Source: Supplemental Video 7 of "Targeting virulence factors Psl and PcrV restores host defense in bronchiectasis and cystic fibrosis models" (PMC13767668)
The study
The authors put P. aeruginosa embedded in agarose beads (sieved to about 40-100 µm) into mouse lungs through the oropharynx, then film immune cells and bacteria in the lungs of living, anaesthetised, ventilated mice through a suction-stabilised window between the ribs.

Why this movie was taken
It is the latest point, 168 hours (7 days) after infection, in a series following alveolar macrophages, the resident phagocytes of the air spaces. The mice are described as wild type and untreated. Blue: alveolar macrophages, labelled with a phagocytic dye (PKH26 according to the figure legend) given into the airways before infection. Green: fluorescent P. aeruginosa, in beads or outside them. Neutrophils are not shown. Single panel; spinning-disk confocal, 10x objective, z-stacks 50 µm deep in 5 µm steps. The printed clock runs from 0 to about 2 h 1 min, counted from the start of recording; 160 frames, so roughly 45 s apart. Scale bar 50 µm.

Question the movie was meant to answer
At 7 days after infection, how do alveolar macrophages move, and how do they interact with the bacteria, if at all?

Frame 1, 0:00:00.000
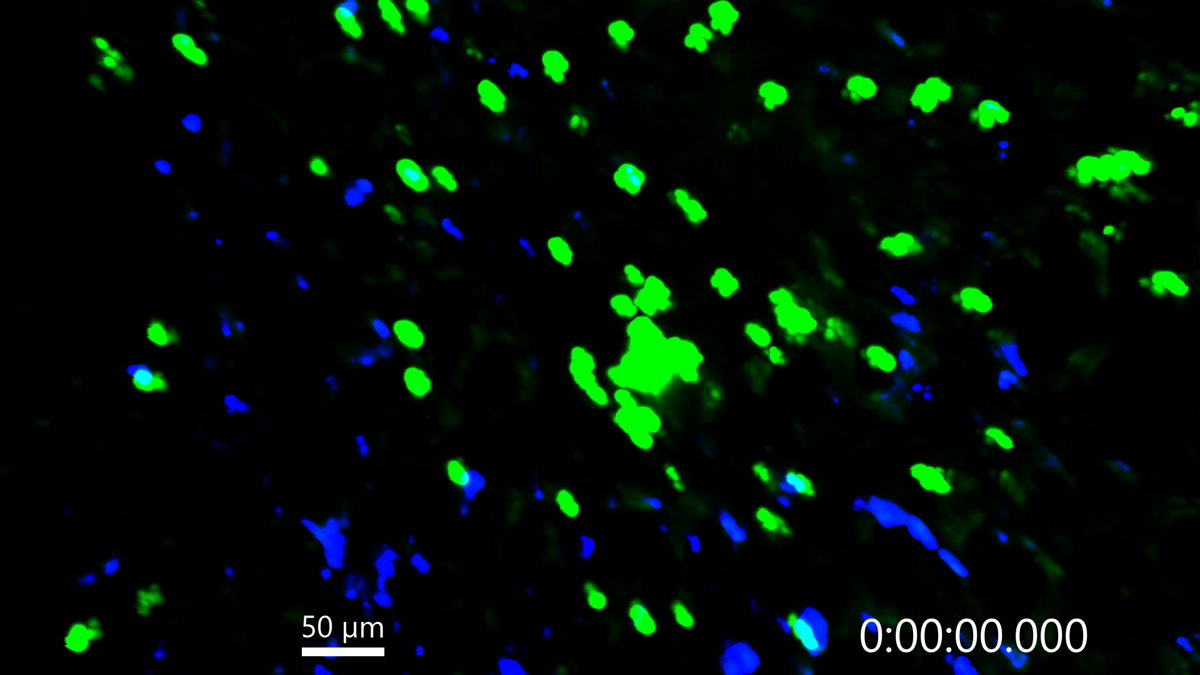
Alveolar macrophages live on the air-facing surface of the alveoli, where in healthy lung they are known to crawl within and between air sacs and engulf inhaled particles and bacteria. Agarose embedding challenges this defence: a 40-100 µm bead is too large for one macrophage to swallow, so it can shelter a growing bacterial population and release escapees. The recording asks whether, after seven days, resident macrophages still patrol, gather around bacteria or take them up.

Fluorescent *P. aeruginosa* still occupies this lung abundantly. The largest mass, roughly 50-70 µm across and lobed, fits a colonised bead or a merged aggregate. Around it lie dozens of separate bodies about 15-20 µm long, far larger than single bacilli; they are probably microcolonies or phagocytes packed with bacteria, including unlabelled cells such as neutrophils.

The PKH26-labelled macrophages do not ring the large mass. They are scattered, some as cell-sized or elongated bodies, many as pieces too small for a whole macrophage, which may be cell parts, debris or dye passed to other cells. A few signals coincide with bacteria, suggesting contact or uptake, although overlap through the 50 µm depth could look the same. Motility cannot be judged yet.

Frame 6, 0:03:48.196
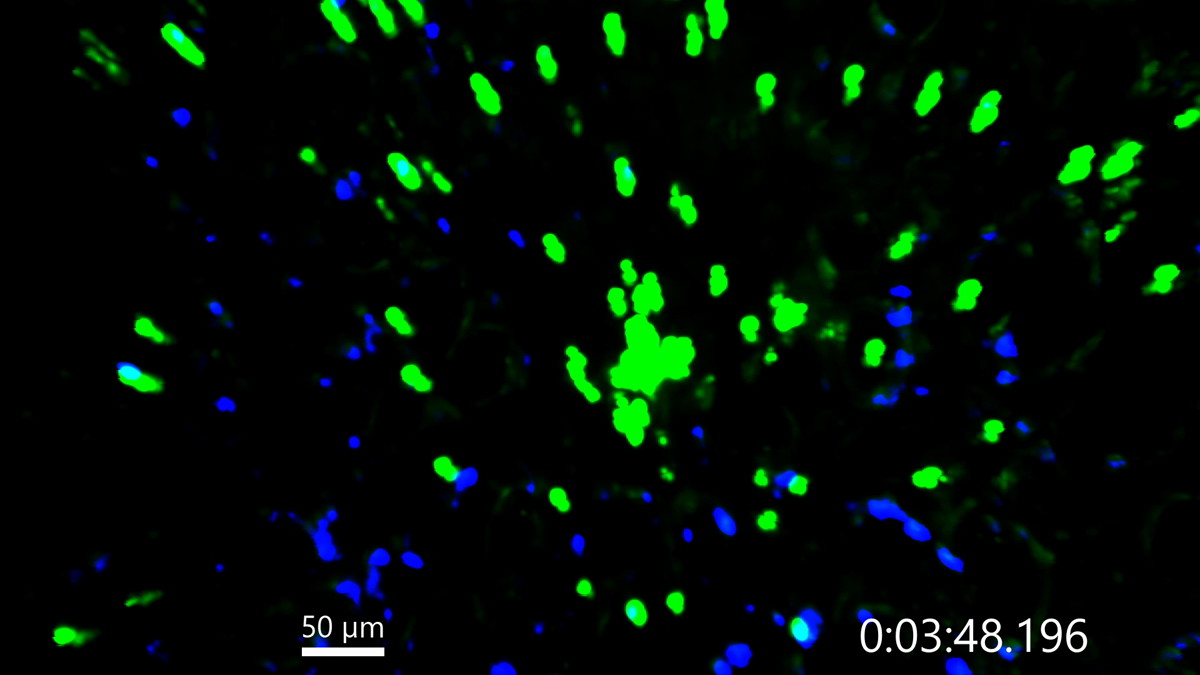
The alveolar macrophages are holding position: over nearly four minutes, none of the PKH26-labelled bodies I can follow crawls clearly toward or away from the bacteria. The elongated macrophage and the branched group keep their places relative to their neighbours. Four minutes is short for cells this slow, so this does not yet show arrest.

One macrophage below and to the side of the large mass stays against a bacteria-positive body throughout. Their overlap shrinks and returns while the pair stays together, which fits stable contact better than progressive engulfment, though neither is proven.

The *P. aeruginosa* mass neither visibly sheds bacteria nor shrinks. The separate bodies also stay put, but neighbours stretch and round up in concert, which probably reflects residual breathing or heartbeat motion during each z-stack. My earlier 15-20 µm estimate was therefore inflated: at their roundest, many are nearer 10-14 µm, about the size of a single cell. That makes bacteria-laden phagocytes more plausible, without excluding compact microcolonies.

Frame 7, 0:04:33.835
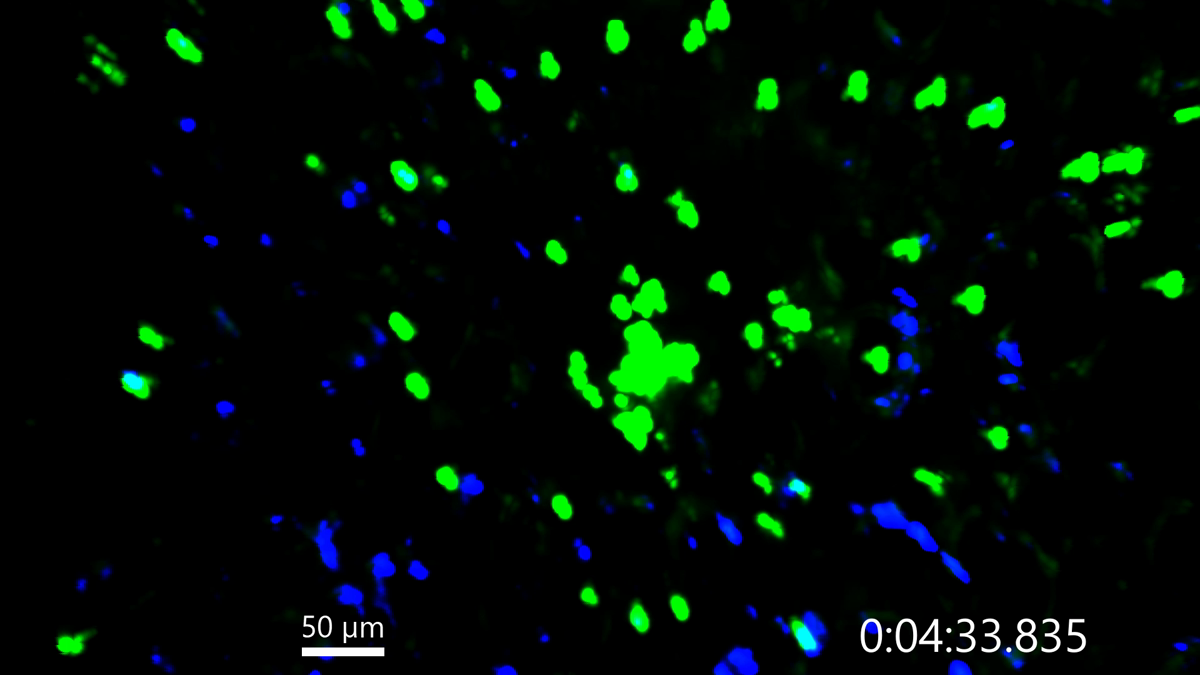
Over these 45 seconds the alveolar macrophages stay put, and neither they nor the bacteria show a clear change in behaviour. The macrophage paired with a bacteria-positive body overlaps it more than before, but nearby bacterial bodies stretch along the same diagonal at the same moment. Tissue motion during the z-stack can therefore explain the change, and it is not evidence of engulfment.

The layout hints at where the macrophages sit. Several PKH26-labelled pieces keep to a curve along one edge of a dark, rounded space about 40-60 µm across, the size of a mouse alveolus. They probably lie against its wall, while a bacteria-positive body beside them stays uncovered by dye.

What I called one elongated macrophage is better read as a row of two or three bodies spanning about 70 µm, too long for a typical single cell; they probably follow a septum or small airway.

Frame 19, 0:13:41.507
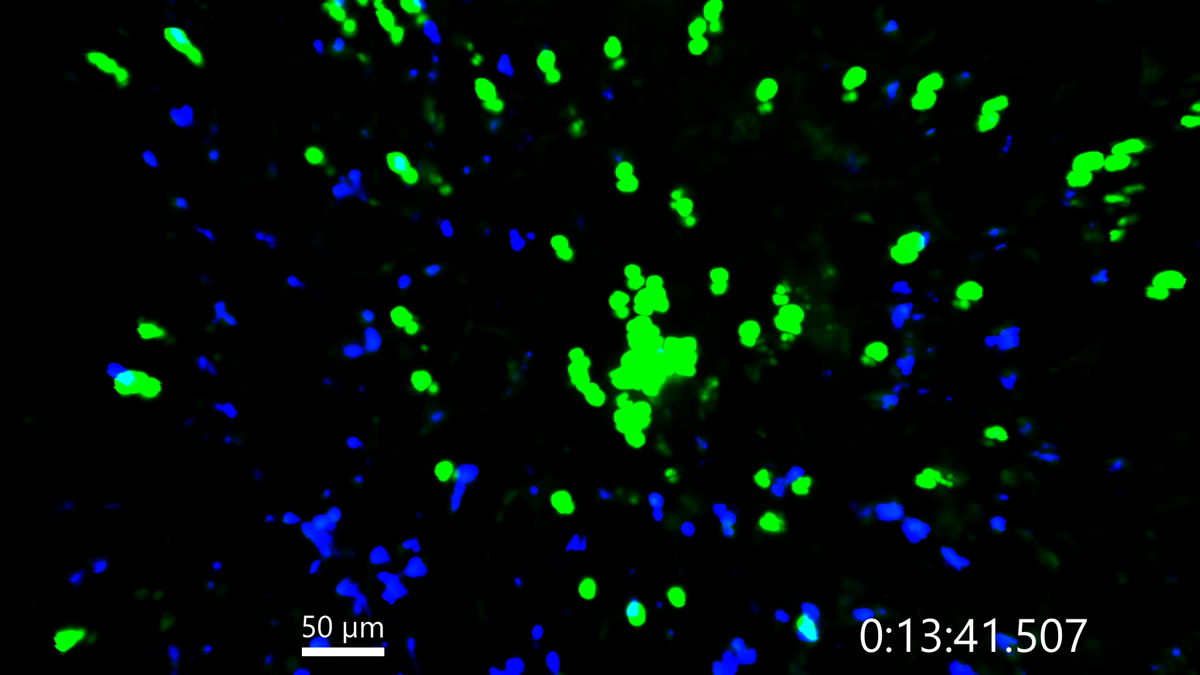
Over nine more minutes the alveolar macrophages remain sessile: none I can follow crawls a cell length, and the bacterial mass keeps its outline without being approached. More PKH26-labelled pieces are visible now, but in the last few minutes most brighten together in place and few vanish, while the bacteria change little. That is a field-wide change in how well the dye is recorded; it is not recruitment, and a simple shift in depth should have hidden some pieces while revealing others.

The macrophage below the mass, on the side toward the large macrophage group, shows a process about 20 µm long. It points away from the bacteria-positive body the cell touches and comes and goes from one frame to the next, so it is probably an existing arm along the alveolar wall, not new growth. The cell shows no sign of wrapping its neighbour.

On the other side, a bacteria-positive body that overlapped dye now lies beside it, and such overlap has reappeared and vanished repeatedly, arguing against engulfment there. A few other overlaps persist, leaving uptake possible. The row of macrophages now resolves into three bodies, supporting the earlier rereading.

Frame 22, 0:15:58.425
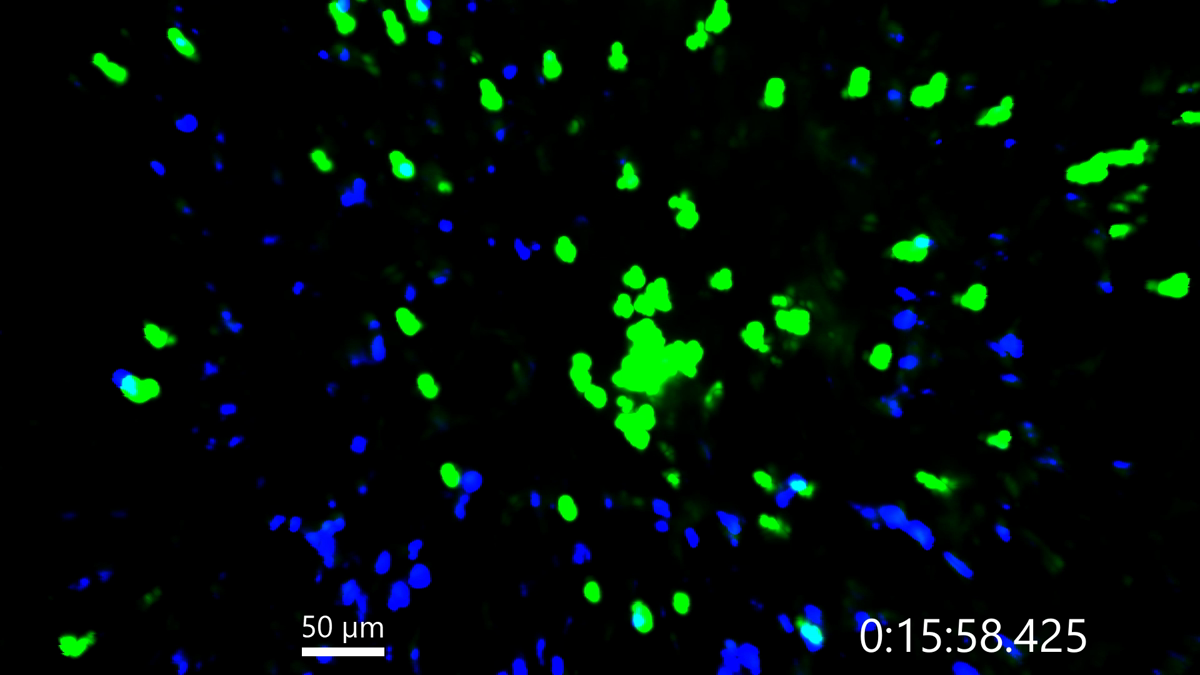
The alveolar macrophages remain sessile for these two minutes. They and the bacteria-positive bodies shift together by only about 3-4 µm, so the tissue is carrying them and none crawls on its own.

The macrophage below the mass keeps its process in every frame, which supports an existing arm. Its cell body looks rounder and the arm thinner and more beaded, perhaps slight retraction, though the bacteria-positive body beside it stretches at the same time. They stay side by side, with no engulfment.

Nearer the row of macrophages, PKH26 signal again overlaps one of two bacteria-positive bodies flanking a macrophage. This is the same neighbour whose overlap has come and gone since the start, so its return fits lasting adjacency displaced by tissue motion better than the beginning of uptake.

Around the edge of the large *P. aeruginosa* mass, the lobes are rounded and roughly 10-15 µm across, like the isolated bodies. That favours an aggregate of microcolonies or bacteria-laden phagocytes, perhaps around a bead, over one solid colony.

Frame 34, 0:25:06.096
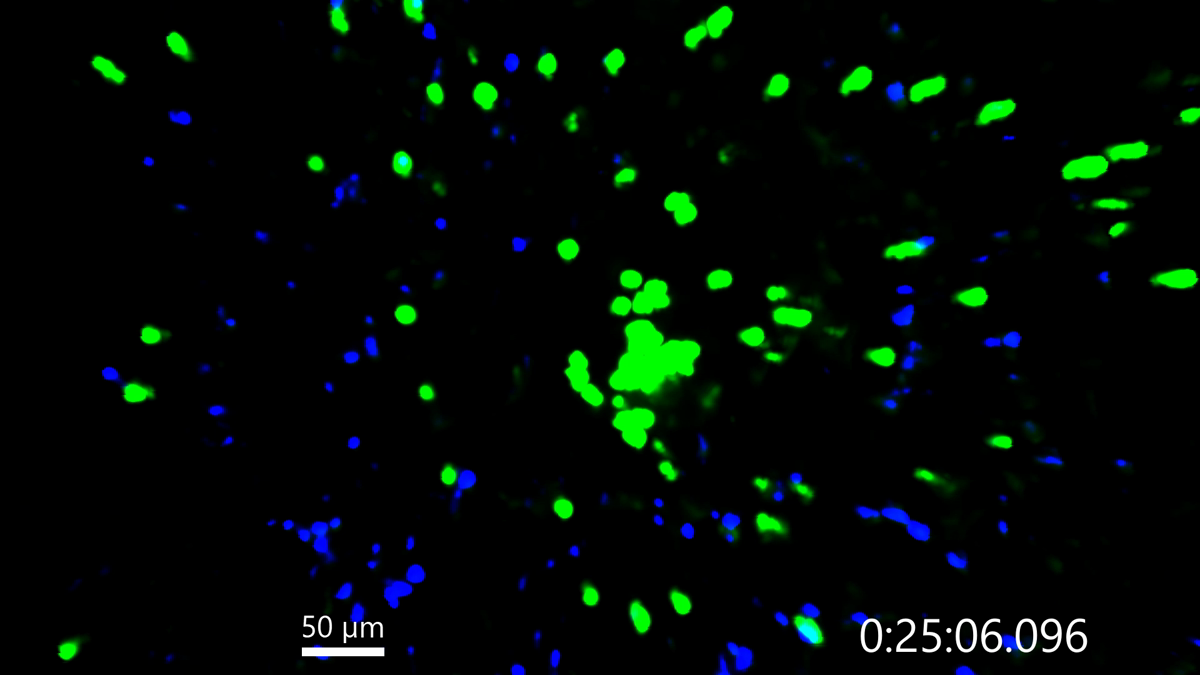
The alveolar macrophages remain sessile, but one bacteria-positive body travels. Near the edge of the field opposite the large macrophage group, it shifts stepwise by about 45-48 µm past stationary neighbours, mostly in the last six minutes, at roughly 7 µm/min. Tissue motion would have carried its neighbours too. In the companion recording of this same field with neutrophils labelled, the body coincides with neutrophil signal when it stops, so a neutrophil carrying *P. aeruginosa* is the best explanation. It passes PKH26-labelled pieces without being held by them.

Near the macrophage row, the overlap vanishes, returns and vanishes again, so it more likely reflects adjacent cells being displaced by tissue motion. The pair at the opposite side of the field also resolves into separate neighbours. Two overlaps elsewhere persist and remain candidates for uptake.

PKH26 signal is sparser, and the branched macrophage resolves into small pieces. Much of this happens in a single step near 0:22, when most labelled bodies dim together and the bacteria hardly change. A field-wide change in recorded dye explains this better than cells leaving, and cell loss is not shown. The large bacterial mass remains unchanged.

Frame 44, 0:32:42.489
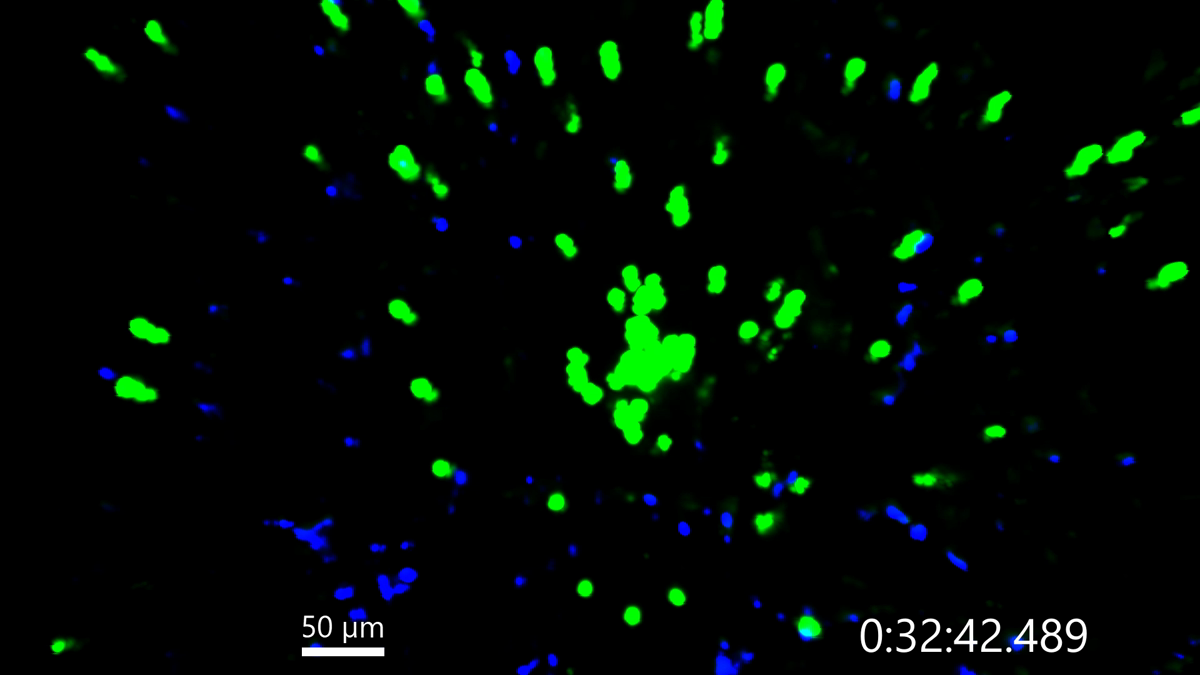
The alveolar macrophages stay sessile through another seven and a half minutes. The bacteria-positive body that travelled 45 µm has stopped beside a bacterial neighbour and a PKH26-labelled piece and keeps that spacing, so its run was brief. A different bacterial body moves slightly: at the field edge beyond the bacterial mass from the macrophage row, it gains about 10 µm toward a neighbour, mostly in the last minutes, while that neighbour and a macrophage beside it hold their places. A phagocyte carrying *P. aeruginosa* could do this, but depth shifts remain possible.

Amid the large mass and the row, a PKH26-labelled piece overlaps one of two flanking bacterial bodies for a few minutes, then lies beside it again, so uptake was not completed. The long-watched macrophage and its neighbour also stay side by side. Its process fades to a faint speck only in the last frame, when PKH26 dims across the whole field at once, so this is not evidence of retraction. Two other overlaps persist and remain candidates for uptake.

Many bacterial bodies now look beaded along locally shared directions, probably as displaced copies from successive z-slices; some lobes I read as separate microcolonies or cells may therefore be duplicates.

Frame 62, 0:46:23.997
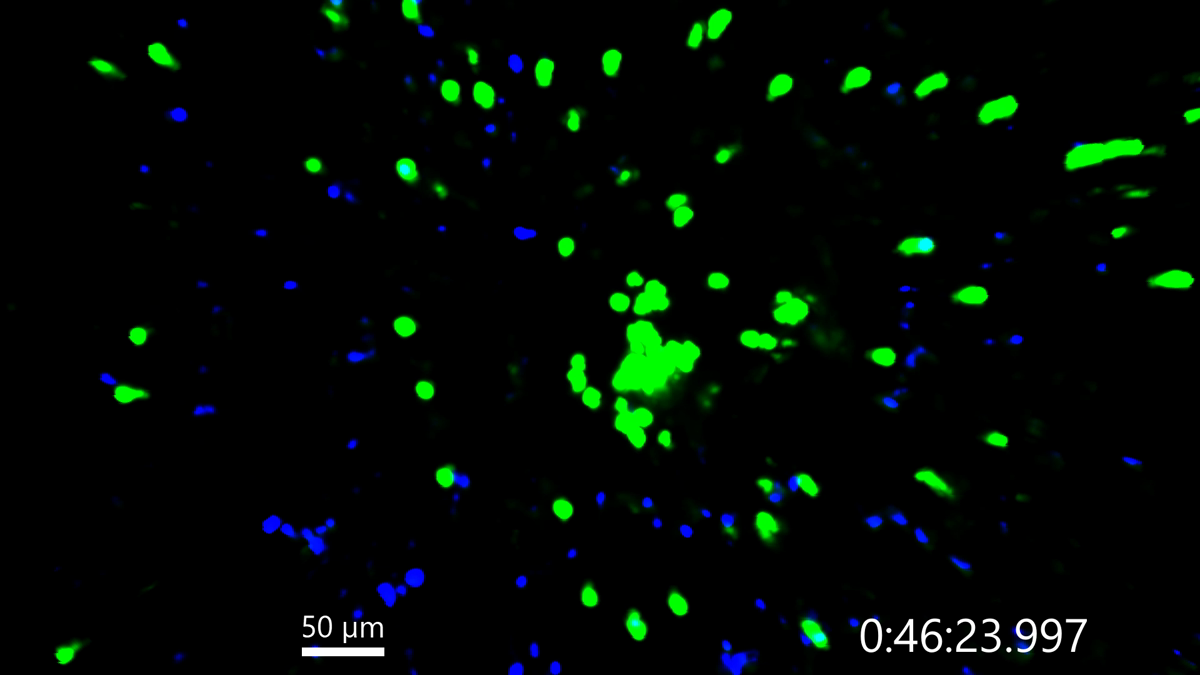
The alveolar macrophages remain sessile for nearly 14 minutes more, neither gathering at the bacterial mass nor leaving their positions. The long-watched cell still sits beside its bacteria-positive neighbour. Three overlaps, including the one above the macrophage row, recur or persist while tissue shifts. They are now the best candidates for internalised *P. aeruginosa*, though stacked neighbours remain possible.

Between the large mass and the row, a second bacteria-positive body appears against an existing one and stays for at least the last seven minutes. Dim bacterial fragments were already there, so they may have brightened in focus, or an unlabelled phagocyte carrying bacteria may have moved in.

At the field edge beyond the mass from the row, the bacterial body that moved toward its neighbour keeps the shorter spacing, about 34-39 µm against some 46 µm before. The displacement therefore lasts, which favours a moving carrier over a momentary stretch. At another edge, two neighbouring bacterial bodies merge into one strip whose span of about 47 µm has hardly changed; nearby bodies are stretched the same way, so that change is probably tissue motion. Elsewhere, several beaded bodies become single and round, supporting the displaced-slice explanation.

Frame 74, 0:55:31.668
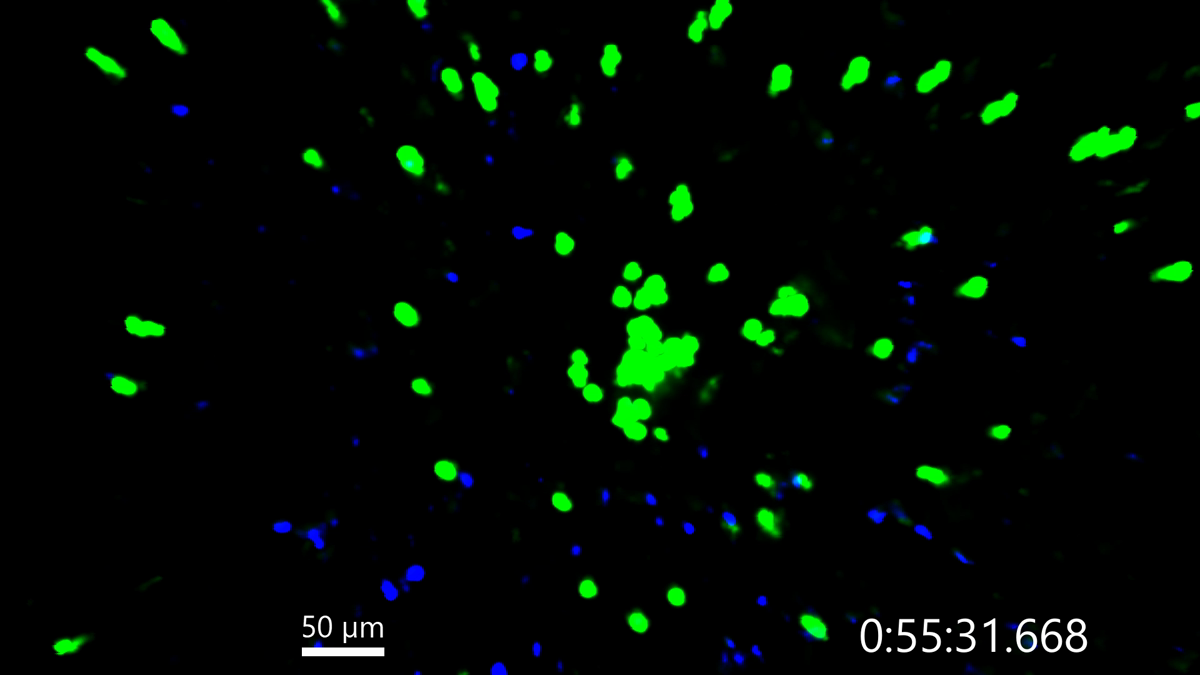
The alveolar macrophages remain sessile for another nine minutes, and none converges on the unchanged *P. aeruginosa* mass. The long-watched macrophage still sits beside its bacteria-positive neighbour. Above it, one small PKH26-labelled body appears about midway and stays for at least the last four and a half minutes. It has no visible approach path, so it more likely became visible in place than crawled in.

Two of the overlaps at the lower edge of the field lose their dye while the bacteria stay. PKH26 signal roughly halves across the field at the same moment, so this is not evidence of digestion or escape. Fainter dye could vanish first under bright bacterial signal, leaving internalisation there unresolved. The overlaps near the macrophage row and above it remain.

At the far edge beyond the large macrophage group, one bacterial body alternates between a round form and a two-lobed one up to about 23 µm long within minutes, and its nearest neighbour stretches in some of the same frames. Tissue motion during the z-stack explains this better than a carrier cell spreading or a second body joining.

